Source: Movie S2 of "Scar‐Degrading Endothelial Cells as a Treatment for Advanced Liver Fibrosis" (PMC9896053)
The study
The authors culture human liver sinusoidal endothelial cells (LSECs) and other cell types on type I collagen matrices, with different stimulating factors, and measure how the cells interact with and affect the matrix. The wider interest is liver fibrosis.

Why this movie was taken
It is live imaging of LSECs primed with accutase and the phorbol ester PMA (labelled "dLSEC" in the frames) on a collagen matrix; a companion movie shows vehicle-treated LSECs (nLSECs). The cells express mVenus and Akaluc (green, marks the cells). Red is collagen I; the paper's assay uses rhodamine-conjugated collagen, presumably also here. Single panel. The printed clock runs from 12 h to 29 h; its zero point and the frame interval are not stated. Scale bar 500 µm.

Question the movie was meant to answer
What, if anything, happens over time to the collagen matrix and to the primed cells cultured on it, and where?

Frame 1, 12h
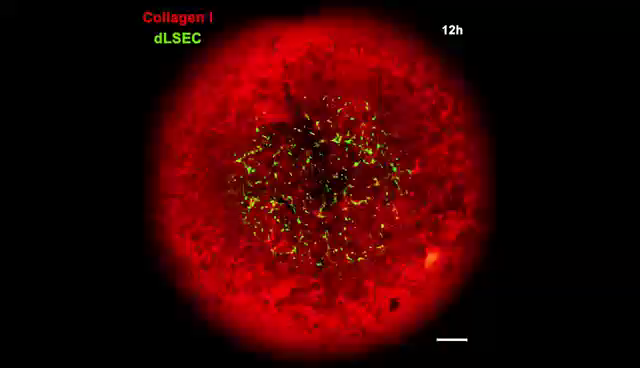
Human liver sinusoidal endothelial cells are sitting on a disc of fibrillar collagen I, the scaffold that accumulates in fibrotic liver. In the body these cells form the thin, fenestrated lining of the sinusoids, over a sparse matrix rather than a dense collagen bed. Endothelial cells grip collagen through integrins, pull on it with actomyosin, and can cut it with matrix metalloproteinases. In endothelial progenitor cells PMA acts through protein kinase C to raise MMP-2 and MMP-9, migration and tube formation (PMC6333344), although intact collagen I is cut by MMP-1 and not measurably by MMP-9 or trypsin (PMC2391116). Accutase, a protease mix, can alter surface proteins (PMC8983651). The experiment asks whether primed cells leave the matrix intact, contract it or digest it.

At 12 h the mVenus-marked cells are detected in a central territory about 3 mm across, as single cells and short chains that suggest early cord-like association; no cells are detectable farther out. Collagen signal is weakest near the centre, but the vehicle-treated companion has an equally dim centre at this hour, so thin casting or uneven illumination explains that better than priming. About 1–1.7 mm out, signal is a quarter to a third lower than in the companion, which could be early loss or a difference between wells. A small dark gap in the periphery shows that some defects may not be cell-made.

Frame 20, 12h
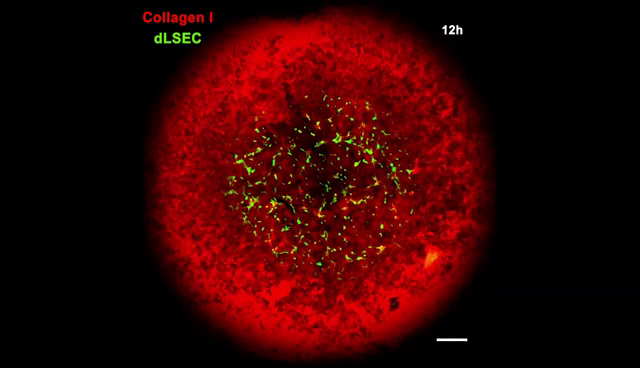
The primed LSECs hold their places, but the collagen around them is probably already losing signal. The movie has advanced by one image, about half an hour, although the clock still reads 12 h. Cells and short chains shift by no more than about 20 µm, while collagen signal falls by roughly 6–11% at every distance from the centre; the vehicle-treated companion hardly changes. Part of the visible difference is detail resolving as the video sharpens, so one step is weak evidence for matrix loss.

The clearer view does refine the starting state. A curved, collagen-free slit lies directly against a row of cells within the colony, the kind of gap that local digestion, or traction pulling fibres aside, could open. Some cells coincide with strong collagen signal, possibly fibres gathered at their surface or collagen fragments taken up, though simple overlap in projection would look the same. The outer matrix, where no cells are detectable, is also mottled with small dark pits, so fine-scale unevenness belongs partly to the gel itself. Stronger evidence of remodelling would be gaps or signal loss that grow where the cells are, beyond any change in the companion.

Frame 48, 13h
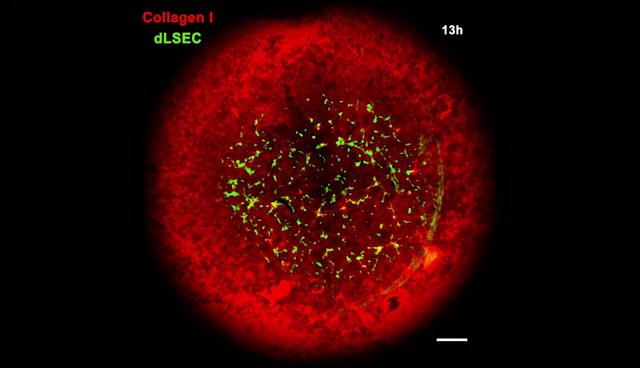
The primed LSECs are still holding position while their matrix keeps dimming. Interior chains and the row beside the slit barely move in this hour, so they probably remain anchored to collagen through integrins. More mVenus-marked cells are detectable around the colony margin, but few can be traced outward from earlier positions. Dim cells coming into focus or above threshold is therefore as likely as spreading.

Collagen signal falls by about 10% in the cell territory and 6–7% in the outer matrix, while the vehicle-treated companion changes by 1–2% at most. Bleaching or drift common to both wells cannot explain that. Soluble or activated proteases diffusing from the cells could thin matrix beyond their reach, but a local change in gel height could also dim it. The slit has not clearly widened.

A faint, streaky arc of mVenus signal now appears several hundred micrometres outside the colony, and it brightens in place over successive images. Endothelial cells could not have crawled there so fast. It is probably a band of primed cells that was already sitting on a higher part of the gel near its edge and is coming into focus as the gel thins or sinks, rather than a migrating front.

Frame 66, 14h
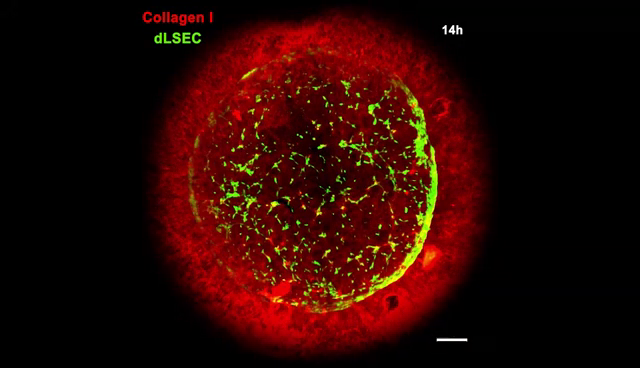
The primed LSECs prove to be part of a larger cell-covered sheet whose margin is now being drawn together or brought into view. The arc has resolved into a dense, streaky band of mVenus-marked cells, and fainter segments have emerged on the opposite side, outlining a ring about 4 mm across.

Interior chains stay put while scattered cells appear hundreds of micrometres outside the former colony, too far for endothelial crawling in an hour. These cells were therefore probably already there, on a sloped gel surface, and entered focus as the matrix sank, thinned or deformed. The strongest part of the band also sits slightly further inward, roughly 50–100 µm, a hint of actomyosin-driven contraction.

Collagen signal falls by about another tenth, both inside the ring and outside it, while the vehicle-treated companion stays almost level. The slit has not widened. The dimming is therefore peculiar to this well, but whether the gel is thinning through digestion or only sinking and compacting is not yet separable.

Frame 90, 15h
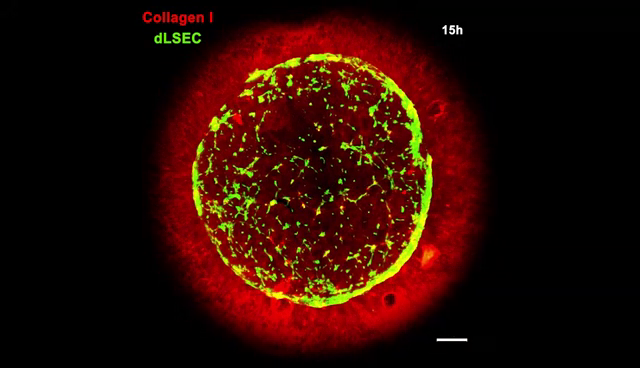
The primed LSECs and the collagen they hold now appear to be contracting from the rim inward. The mVenus-rich band has become a nearly complete ring and narrowed from about 4.0 to 3.9 mm, with opposite sides each moving inward by roughly 70–90 µm. A dark pit and other marks in the matrix outside the ring also shift toward it, while the central slit and interior chains barely move. That graded displacement favours traction transmitted through the gel, probably by actomyosin pulling through integrins, over a change in focus alone, though some rim cells probably became visible as the margin changed height.

Strain is uneven: one stretch of rim has pulled inward past its neighbour, and the fine link between them is no longer visible, leaving a notch. Cell and collagen signals overlap along much of the rim, fitting fibres gathered there, but stacked or folded layers would look similar. Digestion remains possible, perhaps by weakening the gel or its attachment, yet the slit has not widened.

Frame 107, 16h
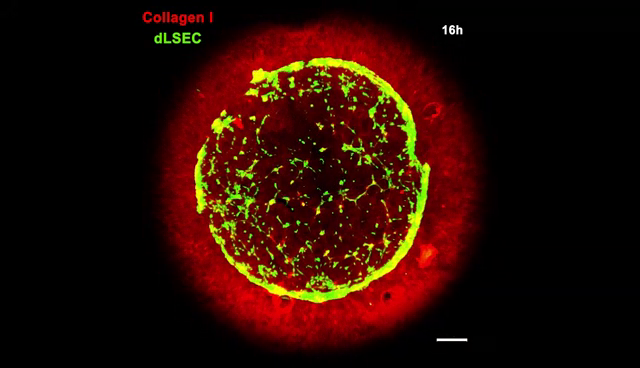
The primed LSECs keep drawing their margin inward, and the strain is now concentrated in the rim itself. The ring shrinks by about another 0.1 mm across its width and slightly more along its height. Stretches that were streaky or sparse have become a continuous mVenus-rich cord. Interior chains barely move, while cells near the margin shift inward less than the rim does, so the edge is being compacted against a nearly fixed centre. This probably reflects rim cells pulling along the cord by actomyosin, like a purse string, though folding or rolling of the gel edge fits too.

The cord is not intact: one gap has widened from roughly 0.3 to 0.5 mm, and a new step separates two other segments. These breaks suggest that tension exceeds cohesion there, possibly helped by proteolysis. Marks in the outer matrix still follow the rim, so it remains mechanically connected. The central slit has not grown, so these frames support contraction more strongly than digestion.

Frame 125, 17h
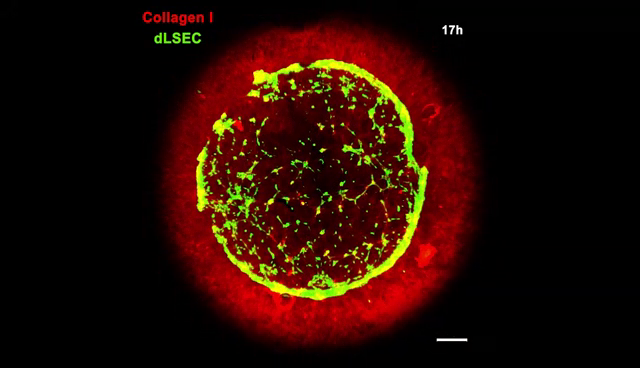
The cell-rich rim keeps contracting without slowing, and much of its strain now runs along the cord. The ring loses about 50–80 µm across in only about half an hour, against 80–150 µm in the previous full hour. The free end at the notch retracts along the rim by about 50 µm, the short segment opposite shortens slightly at both ends, and a hairline break in the upper rim opens to roughly 0.1 mm. Segments that shorten while gaps open between them suit tension held within a cord of LSECs and gathered collagen, probably from actomyosin, though elastic recoil after tearing would look the same.

The bright collagen patch outside the ring drifts inward about 20–30 µm, so the outer matrix is still mechanically coupled. A dark round pit there, which had shrunk from about 0.18 to 0.11 mm over the previous hour, is now gone, so it was probably a dissolving bubble rather than a lasting matrix defect. Interior chains and the slit hold steady, and collagen signal inside the ring slips by less than a tenth, so contraction is still the main change.

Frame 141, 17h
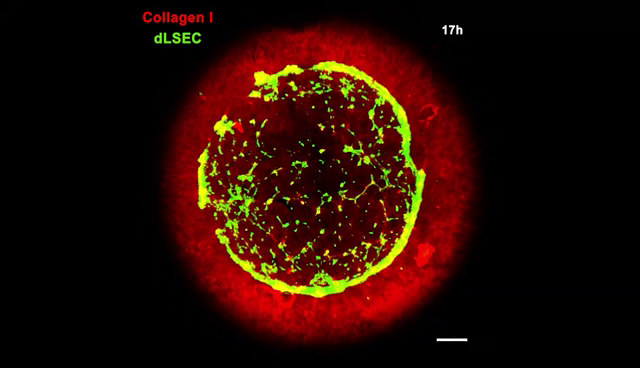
The primed LSECs keep tightening their rim around a nearly stationary interior. The ring loses roughly 60–90 µm more across its width and height in about half an hour, among the fastest contraction so far. The collagen patch outside the ring moves inward about 30–40 µm, close to the displacement of the neighbouring rim. That fits tension carried through collagen fibres into the outer matrix.

The cord is also shortening lengthwise: the free end below the short isolated segment pulls back by about 50 µm and rounds up, and the break in the upper rim widens to nearly 0.2 mm, still crossed by a thin link. Rounding suggests that cells and gathered collagen bunch up once tension is released, probably by actomyosin contraction plus elastic recoil; proteolysis could have weakened the break points, but these frames do not show it. Interior chains barely move and interior collagen signal holds level, while signal just outside the rim rises by about 6%. That is what compaction of matrix against the rim would give, so contraction explains this interval better than digestion.

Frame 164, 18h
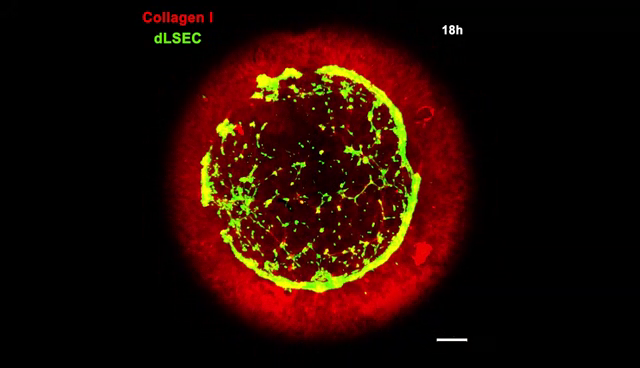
The primed LSECs are still contracting the sheet, and the surrounding collagen is being carried along with it. The ring loses about 0.12–0.14 mm in width and height, leaving it roughly 3.7 mm across. Marks in the matrix outside the rim move inward 40–80 µm, often nearly as far as the adjacent cord, and collagen signal just outside the rim rises by about 6%. That fits actomyosin force passing through integrins into connected fibres and packing them near the rim, not a cord sliding over a fixed gel. The faint outer limit of the collagen signal retreats by about 80 µm, farther than most of the marks, so it is not simply towed; the outermost gel is also dimming.

Cells just inside the lower rim move inward less than the cord, and the central chains hardly move, so compaction remains greatest at the margin. The thin link across the upper break is now lost, making that rupture clear, while the other breaks change little. Collagen inside the ring barely falls in this hour, so compaction still outweighs any interior digestion, although slow proteolysis elsewhere is not excluded.

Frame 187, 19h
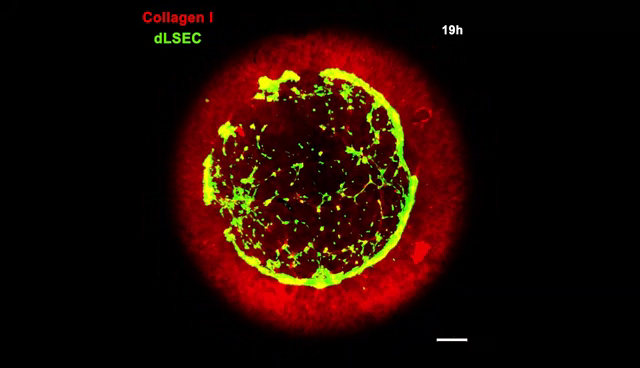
The primed LSECs keep pulling the rim inward, and collagen inside the ring has begun to disappear. The rim loses about 0.09 mm in width and 0.11 mm in height, leaving it near 3.6 mm. Marks in the outer matrix move in by roughly 40–60 µm, as before. The blurred outer limit of the collagen retreats by about 90 µm, nearly twice as far as the rim on each side, so outermost signal is being lost as well as carried inward.

Interior collagen signal falls by about 15% in this hour, while signal just outside the rim stays level and the vehicle-treated companion barely changes. Uniform bleaching cannot dim the interior alone, and the central chains barely move, so their matrix has not simply been dragged to the rim. Local digestion or thinning beneath the interior cells now fits best, although a local drop in gel height would look similar.

The upper break widens from about 0.2 to 0.3 mm, mainly because the longer cord's free end retracts. That fits tension held along the cord, by actomyosin or elastic recoil, while the other breaks barely change. The gap exposes collagen-poor ground where the cord had lain.

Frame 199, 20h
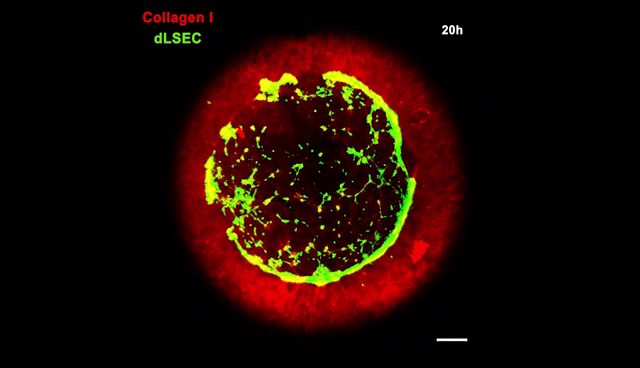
The primed LSECs continue to tighten their margin while the matrix beneath the interior cells thins. The rim loses about 70 µm in width and up to 100 µm in height. The matrix follows unevenly: a mark outside the upper-left rim moves inward roughly 50 µm, while the bright collagen patch on the far side shifts only 10–20 µm. Collagen there is probably more firmly anchored, or takes up part of the strain.

The upper break widens from about 0.3 to 0.4 mm as both facing ends retract, consistent with tension held in each cord segment.

Interior collagen signal drops by about another 20%, while signal just outside the rim changes by only a few per cent overall. The loss is not symmetrical: along the right-hand rim collagen falls relative to mVenus and the neighbouring matrix dims, whereas the upper and left matrix holds. The vehicle-treated companion shows no such change at these hours. A loss this patchy argues against bleaching and suits uneven digestion or thinning of the gel, with tilt or a local height change as the main alternative. The central chains themselves stay in place.

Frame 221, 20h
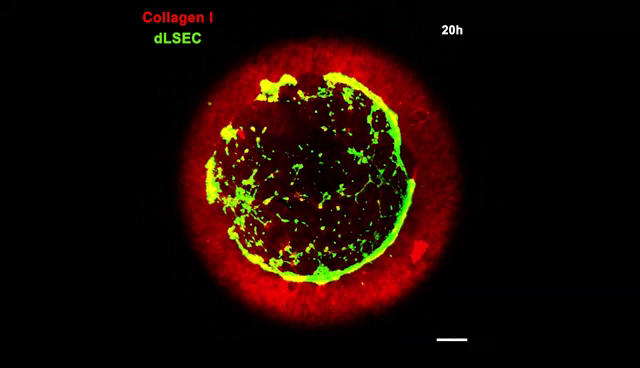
The primed LSECs are still tightening their margin, and the interval is too short to show a clear change of pace. The rim loses about 20 µm in width and 20–40 µm in height over roughly half an hour, so it is contracting at a similar or somewhat lower rate than in the previous hour. The upper break hardly widens, and the free cord ends hold their shape, so some of the tension along the cord may already be released or balanced by compacted collagen.

Small landmarks in the outer matrix, including the bright collagen patch and a pit below the lower rim, move inward only about 10–30 µm, much like the adjacent cord, so the gel remains mechanically coupled to the cells. The blurred collagen limit, however, retreats by roughly 70 µm all round. Most of that retreat is therefore loss of signal, not inward travel, and the companion's limit does not move.

Collagen inside the ring falls by about another 10%, while signal just outside it holds. The central chains stay put but begin to dim slightly, so their support is thinning faster than they are moving.

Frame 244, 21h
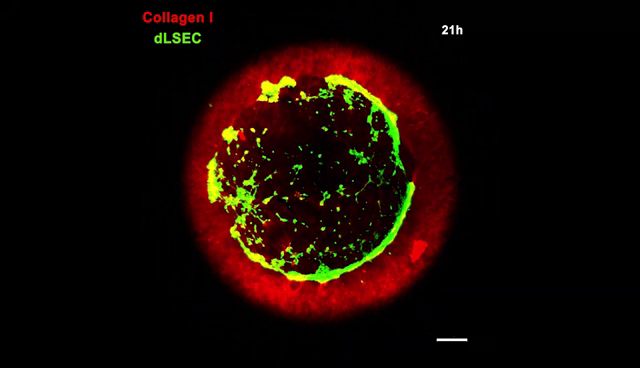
The primed LSECs still draw the rim inward, at a modest pace, and the matrix inside it is now being lost quickly. Interior collagen signal falls by more than a quarter in this hour. Signal just outside the rim drops only about 6%, mainly on the right, and the vehicle-treated companion stays level. With the central chains fixed in place, that selective loss fits digestion or thinning beneath the cells better than bleaching or fibres being swept to the rim.

The ring loses about 30–40 µm in width and 60–70 µm in height, leaving it close to 3.4–3.5 mm across. Small marks in the outer matrix move in by roughly 30–40 µm above and below, but the bright collagen patch scarcely shifts, and the rim beside it hardly advances. Collagen and cells thus stall together there, which probably reflects firmer local anchoring, rather than a lack of coupling to the cells.

Tension still runs along the cord: the upper break widens slightly, and the free end of the large lower segment retracts about 50 µm, its link to the facing tail drawn out to a thread.

Fine chains near the right rim dim but stay thin and in place, so they are not simply blurring out of focus; the cells may be dying, detaching or losing marker.

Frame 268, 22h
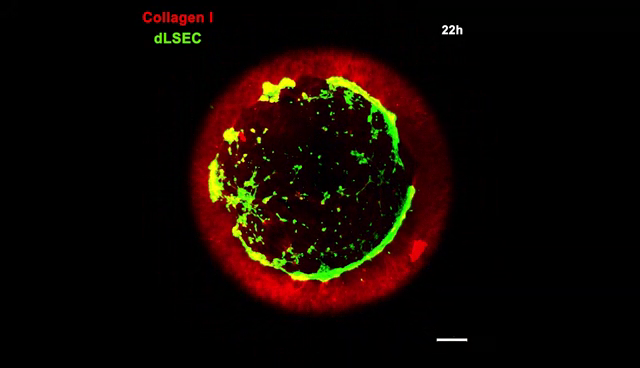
The primed LSECs keep shortening their cord segments, and the last thread across the notch in the right rim parts. The long lower segment's free end retracts roughly 70 µm along the rim, while the thin tail facing it also pulls back, leaving a gap of about 0.3 mm. A bright collagen strand still runs from the lower segment's tip into the outer matrix, as if pulled taut. The ring overall loses only 20–70 µm across. Lengthwise shortening thus outpaces inward travel, which suits actomyosin tension, or elastic recoil, within severed cords of cells and gathered collagen. On the lower-left rim the cord draws inward about 50 µm and a thin neck lengthens beside the bottom segment, possibly a point of growing strain.

Interior collagen loses about another quarter of its signal and the matrix just outside the rim about a tenth, most on the right beside the parted notch and hardly at all on the left. Weaker matrix there may have let the link fail, though the movie shows only that the two coincide. The bright collagen patch stays fixed while the blurred outer limit retreats 90–100 µm, so signal is being lost at the edge too. In the companion, collagen signal and its limit remain stable.

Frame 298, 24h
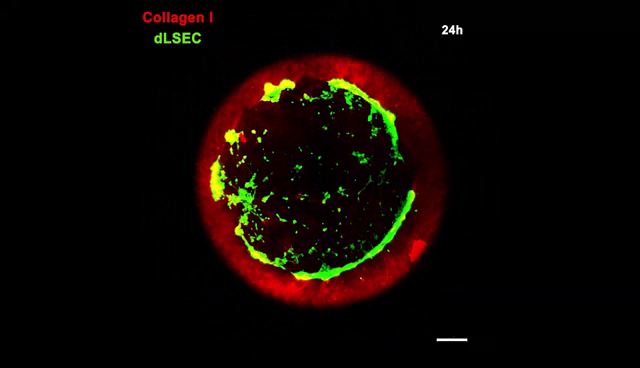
The primed LSECs are still shortening the cord, and its weakest points are giving way. Over about an hour and a half both facing ends at the right-hand notch retract, the long lower segment by roughly 70 µm and the thin tail by about 0.1 mm, so the gap grows to nearly 0.5 mm. The stretched neck on the lower-left rim is now vanishingly thin or parted. The ring loses only about 30–60 µm across, so release along the cord still exceeds inward travel, as actomyosin tension or elastic recoil would produce.

The breaks expose a fairly sharp collagen border: beside the notch, the collagen-poor interior reaches slightly outside the line of the cord, and at the upper break the border follows the former line of the rim. The cords have slid away from ground that has little collagen left, as expected if matrix beneath them had been digested or torn.

Interior collagen falls by about another third and the matrix just outside the rim by about a fifth, so loss is spreading outward. The collagen patch stays fixed while the outer limit retreats about 100 µm and grows sharper. The companion's collagen is unchanged, so ordinary bleaching is unlikely; local thinning of the gel fits better.

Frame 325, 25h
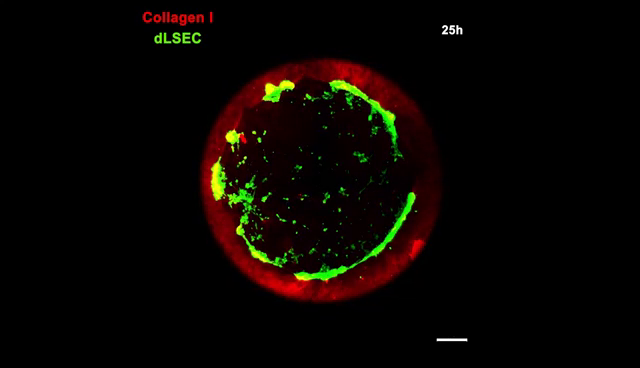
The primed LSECs are still shortening their cord segments, but inward contraction has nearly stalled. The ring loses only about 15–30 µm, while at the right-hand notch the long segment's free end retracts roughly 50 µm and the facing tail somewhat less, widening the gap to nearly 0.6 mm. On the lower-left rim the stretched neck now looks parted, and its ends separate by about another 50 µm. Actomyosin shortening or elastic recoil within severed cords explains this better than a closing ring. Compacted collagen or anchorage probably resists further inward travel.

Collagen just outside the rim loses more than a third of its signal in this hour, now that little is left inside. The outer limit retreats another 70–90 µm almost evenly and cuts across the bright collagen patch: its outer part disappears while its inner edge stays put. That is loss of visible signal rather than inward towing. The limit also keeps sharpening, as it would if a thick gel's out-of-focus glow were disappearing as the gel is eroded. The vehicle-treated companion keeps its signal and its limit over these hours, so bleaching is unlikely, though sinking of this gel could contribute. Interior mVenus signal is fading too, which suggests that interior cells are being lost.

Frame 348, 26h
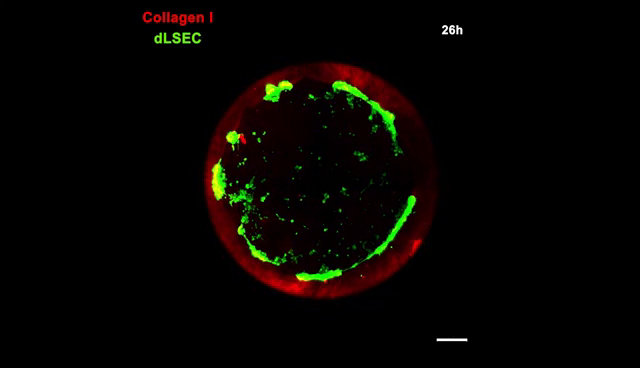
The primed LSECs are splitting their remaining long cord segments into shorter, denser clumps. In the lower segment, the cells pull toward either end, leaving a blunt-ended mass at the bottom of the rim joined to the right-hand arc only by a thin thread. The upper-right cord develops a similar, milder neck. Outer ends retract too, by roughly 35–60 µm, widening the right-hand notch to nearly 0.7 mm and the upper break to about 0.65 mm. Shortening on both sides of a thinning neck suits actomyosin tension exceeding local cohesion, although elastic recoil or proteolytic weakening could contribute.

The ring hardly closes, by about 10–20 µm. At the upper break, the exposed collagen border barely moves while the cord ends slide along it. Cell shortening is probably now partly uncoupled from matrix displacement, unlike the earlier towing.

Collagen just outside the rim falls by about two-thirds in this hour and its outer limit retreats about 65 µm, while the companion remains stable. The cords are therefore splitting as the matrix around them vanishes, and digestion is a likelier cause than bleaching. Interior chains fade by about a third but stay thin and in place, which suits loss of cells or of their marker better than blurring.

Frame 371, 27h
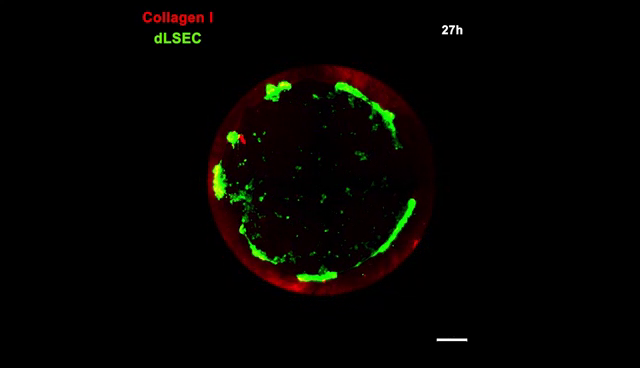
The primed LSECs keep separating into short, compact masses as the links between cords fail. The thread joining the bottom mass to the right-hand arc is now barely visible or parted. The bottom mass retracts about 80 µm from it and straightens, as expected when a pull from one side is released. The upper-right cord's neck thins further and its lower tail withdraws about 0.1 mm, widening the right-hand notch to roughly 0.8 mm. Ring diameter hardly changes, so actomyosin shortening or elastic recoil now acts mainly along the rim.

Some small interior clusters shift about 40–75 µm in different directions while neighbours stay put. That favours local crawling or release of local tension over a common gel movement.

Little collagen is left to resist these pulls: signal inside the ring is at background, and outside it only patches above, to the left and at the bottom remain. The outer limit retreats about 60 µm and is now sharp. In the companion nearly all the collagen signal persists at this hour, so bleaching does not account for the loss, and digestion by or around the primed cells is the best-supported reading, though no protease is visible here.

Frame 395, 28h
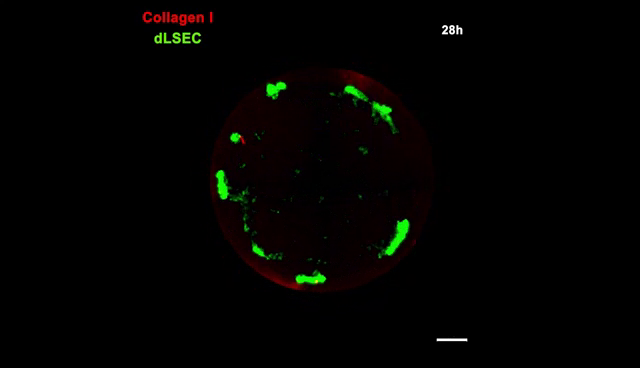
The primed LSECs have largely lost their ring-like continuity, and the remaining cords are collapsing into short, thick masses. The thread from the bottom mass to the right-hand arc is gone, and the neck in the upper-right cord has thinned to a faint link. After holding for most of this hour and a half, the arc then shortens suddenly: its upper free end withdraws about 0.3 mm while its lower end barely moves, and the mass becomes visibly thicker. That fits failed adhesion along the upper stretch, letting actomyosin tension or elastic recoil bunch up the cells and attached collagen; folding or rolling would look similar. The facing upper-right cord retracts by about 0.25 mm, opening the right-hand notch to roughly 1.4–1.5 mm. The bottom and left masses shorten too, but the ring does not close. Some interior clusters also shift outward, one by about 0.2 mm, as if ground tension were being released.

The last collagen patches outside the rim fade, while the interior was already at background. The collapse thus follows most of the collagen loss, as expected if failing matrix removed the anchorage holding the cords out. Interior mVenus signal falls by about two-thirds, yet in the companion it does not fade, so interior cells are probably dying, detaching or shedding marker.

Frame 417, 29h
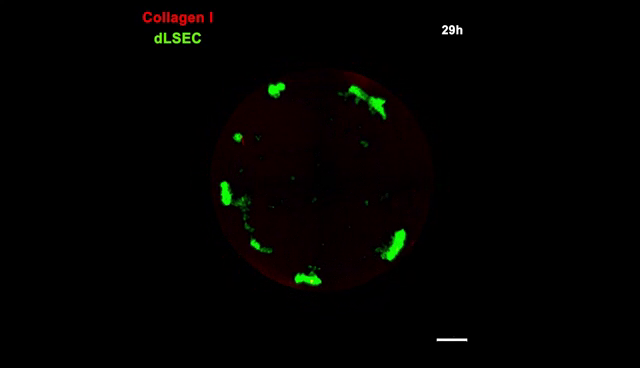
The primed LSECs keep condensing into separate short masses on ground that has almost no detectable collagen left. The right-hand arc shortens by roughly 0.1 mm and slides down the rim, while the facing cord retracts about 0.3 mm, widening the notch to about 1.8 mm. That cord's two pieces draw closer and stay linked across their thin neck. A bright collagen speck in the bottom mass travels about 80 µm with the cells, fitting matrix held or taken up by them.

The few interior clusters still visible shift about 65–140 µm, more of them outward than inward, and some faster than typical endothelial crawling. They probably ride on a remnant that is recoiling or being pulled toward the rim masses, perhaps after tearing or proteolysis.

The last bright collagen patches outside the rim fade, yet the outer limit hardly moves: what remains is a faint, even disc with a sharp circular edge about 3.7 mm across, probably the floor of the well showing at background level. The cell masses stay bright, though possibly saturated, and the companion keeps nearly all its collagen signal at this hour. Digestion of the matrix is therefore better supported than bleaching or defocus, while the protease responsible cannot be seen.

